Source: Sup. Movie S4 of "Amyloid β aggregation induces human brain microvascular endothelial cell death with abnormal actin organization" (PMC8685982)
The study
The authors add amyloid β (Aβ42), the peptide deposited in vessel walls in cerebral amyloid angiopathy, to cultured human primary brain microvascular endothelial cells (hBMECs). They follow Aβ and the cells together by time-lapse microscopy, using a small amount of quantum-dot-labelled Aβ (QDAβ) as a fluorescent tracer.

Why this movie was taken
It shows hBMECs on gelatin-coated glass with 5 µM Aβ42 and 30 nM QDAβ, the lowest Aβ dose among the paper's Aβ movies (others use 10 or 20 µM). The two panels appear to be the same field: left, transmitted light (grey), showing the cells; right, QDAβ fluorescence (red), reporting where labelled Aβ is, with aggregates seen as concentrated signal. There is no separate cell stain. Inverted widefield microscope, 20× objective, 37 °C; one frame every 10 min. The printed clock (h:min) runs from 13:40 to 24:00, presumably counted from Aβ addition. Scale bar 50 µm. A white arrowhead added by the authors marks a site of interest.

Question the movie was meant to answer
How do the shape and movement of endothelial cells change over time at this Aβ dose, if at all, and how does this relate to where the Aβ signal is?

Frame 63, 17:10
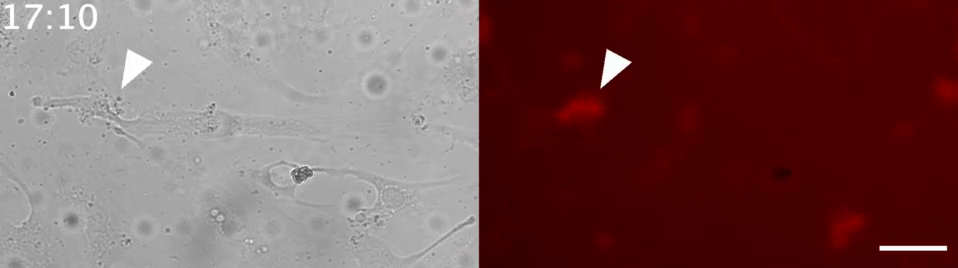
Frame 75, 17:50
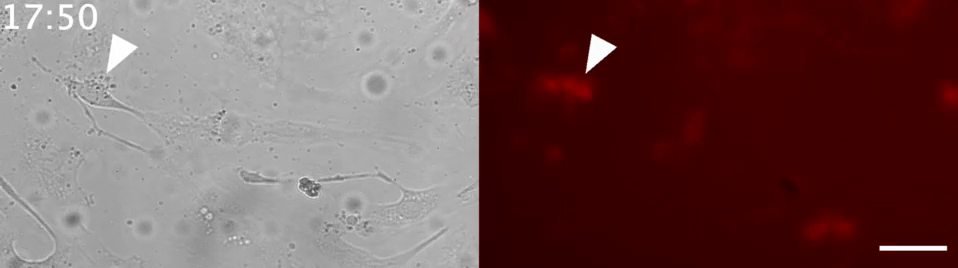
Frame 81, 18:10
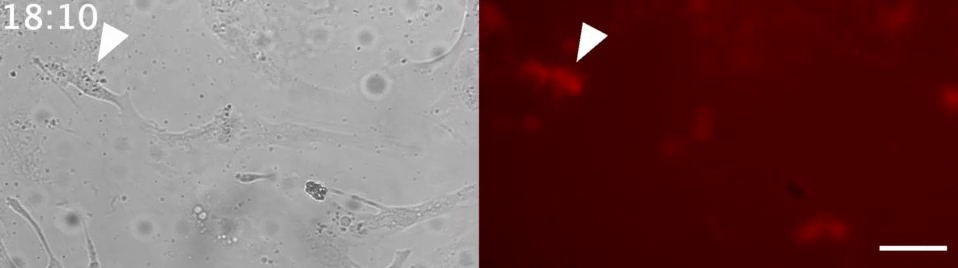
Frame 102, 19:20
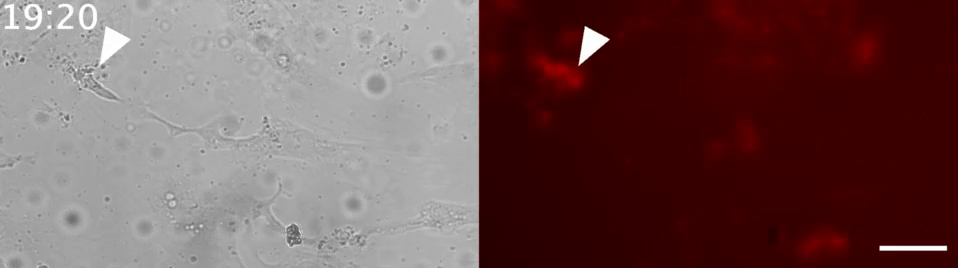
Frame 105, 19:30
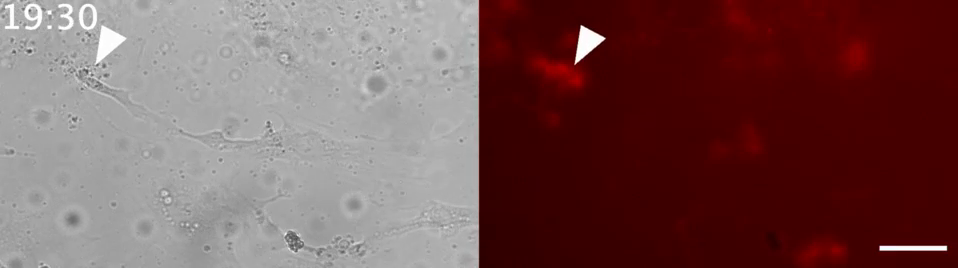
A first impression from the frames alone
Burst of very fast transport of an Aβ patch toward the marked Aβ-laden end, followed by hours of near-arrest there. Seen: the patch drifts slowly from 13:40 to 17:10, about 40 µm in 3.5 h. It then covers very roughly 100 µm up to 18:00, close to 2 µm/min. It pauses below the marked end, reverses slightly, and stays in that neighbourhood for about 6 h. Established: cultured endothelial cells usually crawl at tens of µm per hour, so a burst like this suggests a rear snapping forward or released tension rather than steady crawling. Inference: the stop beside the largest nearby Aβ mass could be capture by a sticky deposit or by contact with the marked cell, or it could be coincidence. The notes record the jump but do not explain the speed or the lasting arrest together.

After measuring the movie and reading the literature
A moving cell carries, then strands, an amyloid clump
In one case, a small amyloid clump that dashed about 100 micrometres in 50 minutes was riding on a crawling cell, and it later came to rest where that cell appeared to pull away and leave it behind.

The cause of the arrest cannot be tested here. There is one event, no membrane or adhesion label, 10-minute sampling, and an amyloid-free control with no patch to strand. My attempts at a control speed distribution failed, so I cannot say that the burst is unusual for these cells.

The motion itself is real. From 13:40 to 17:10 the patch drifts 49 µm. Over the next 50 minutes it covers 104 µm almost straight, ending with two steps of about 30 µm per 10 min. The same granule cluster stays under the fluorescent spot throughout. Independent matching of the granules gives the same steps to 17:50, although its last match is barely better than the runner-up. The large marked patch moves far less, so this is neither a joined track nor stage drift.

The patch is cargo during the burst. It lies on the trailing side of a thin cell whose nucleus travels the same way, roughly 78 µm by eye. A concave edge appears near it at 17:50-18:00. I infer that the rear closes up while the whole cell advances. Four large consecutive steps fit a single elastic snap poorly.

The "lasting arrest" has two phases. After a 20-minute pause the patch still moves by steps of 9-16 µm, partly backwards, between 18:20 and 18:50. A curved edge links cell and granules at 18:40, a narrow process still ends on them at 19:10, and by 19:20 it has gone while the granules stay. From 19:40 the median step is 1.2 µm, and the signal rises to 22:50, then levels. The simplest reading is that the cell left the clump on the substrate. Capture by the large deposit is less likely, with a gap of 24-36 µm between 18:00 and 19:40. Against a special arrest, many other patches are also slow late in the movie.

The source paper already claims that Aβ glues these cells down and that they tear themselves away. Fig. 2B follows only the large patch; the small one is visible and unmarked after its journey. Earlier work from the group shows aggregates forming at motile membrane and remaining after cell death.

What is left is one case in one patch: mobile on a cell first, fixed later, as its cell pulled away. Whether Aβ did the holding is open. Membrane dye at one-minute intervals, with inert beads as cargo, would decide it.

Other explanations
1. Ordinary trailing-edge detachment, with Aβ a passenger (about 0.35; compatible with the sequence). For: rear retraction and leaving material behind are known cell behaviour. Against: nothing measured; no matched Aβ-free granule.
2. Capture by the large marked mass or marked cell (about 0.12). For: it stops in that neighbourhood, and a faint bridge to the mass appears later. Against: 24-36 µm gap from 18:00 to 19:40, no visible process of the marked cell on it, and the patch still moves until its own cell leaves.
3. Pure elastic snap of the rear (about 0.15 as sole cause of the burst). For: the largest steps come last, with a concave edge. Against: four consecutive large steps, and the nucleus travels too. 10 min sampling cannot exclude several snaps.
4. General late loss of motility as Aβ builds up (about 0.15 as the main cause of the arrest). For: late patches are mostly slow, and the authors report less movement with Aβ. Against: the carrier cell itself moves away at 18:40-19:20.
5. Two patches joined, or stage drift (<0.03). Against: checks.

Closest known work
Nearest opened: PMC8685982 (source, opened in full): same anchoring of hBMECs by Aβ and pull-away, in the same movie. Left as new: one further patch, which was transported before it was left.
PMC7297742 (opened, passages): same QD method on PC12 cells; Aβ forms preferentially at motile membrane, and aggregates remain in place after cell death. Here a deposit appears to remain after a cell crawls away.
PMC3688894 (opened, passages): strong edge retractions in endothelial cells; no carried deposit, and no speed I could compare.
Not opened, abstract only: PMC10431708 (fibroblasts leave anchored membranous tracks; no Aβ), PMC11473597 (migrasomes on retraction fibres; different structures), PMC6863396 (rear retraction governed by membrane tension; no Aβ).

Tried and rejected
Feature-matching speed comparison: 5.4% of control and 4.7% of main matches exceed 20 µm per 10 min, S3 0.3%. Taken at face value the control is as fast as S4, which goes against the burst being unusual; many long jumps look spurious, so I use it neither way. Control body centroid: median 3.0, 95th percentile 18, maximum 158 µm per 10 min; it switches target, discarded. Carrier body texture: correlations 0.34-0.50, 13-15 µm per 10 min to 17:50, then lost; discarded in favour of the nucleus by eye, although before the loss it gives a carrier slower than the patch. All-patch linking in S4: 960 steps, median 3.0, 99th percentile 22 µm; the 30 µm step of this patch is the largest, and other steps above 20 µm look like linking errors but were not checked singly. Correction to my first draft: I wrote that the patch rode for over 4 h and about 150 µm; carriage was seen closely only from about 17:00, and net travel 13:40-18:00 is 132 µm from the track in a check.

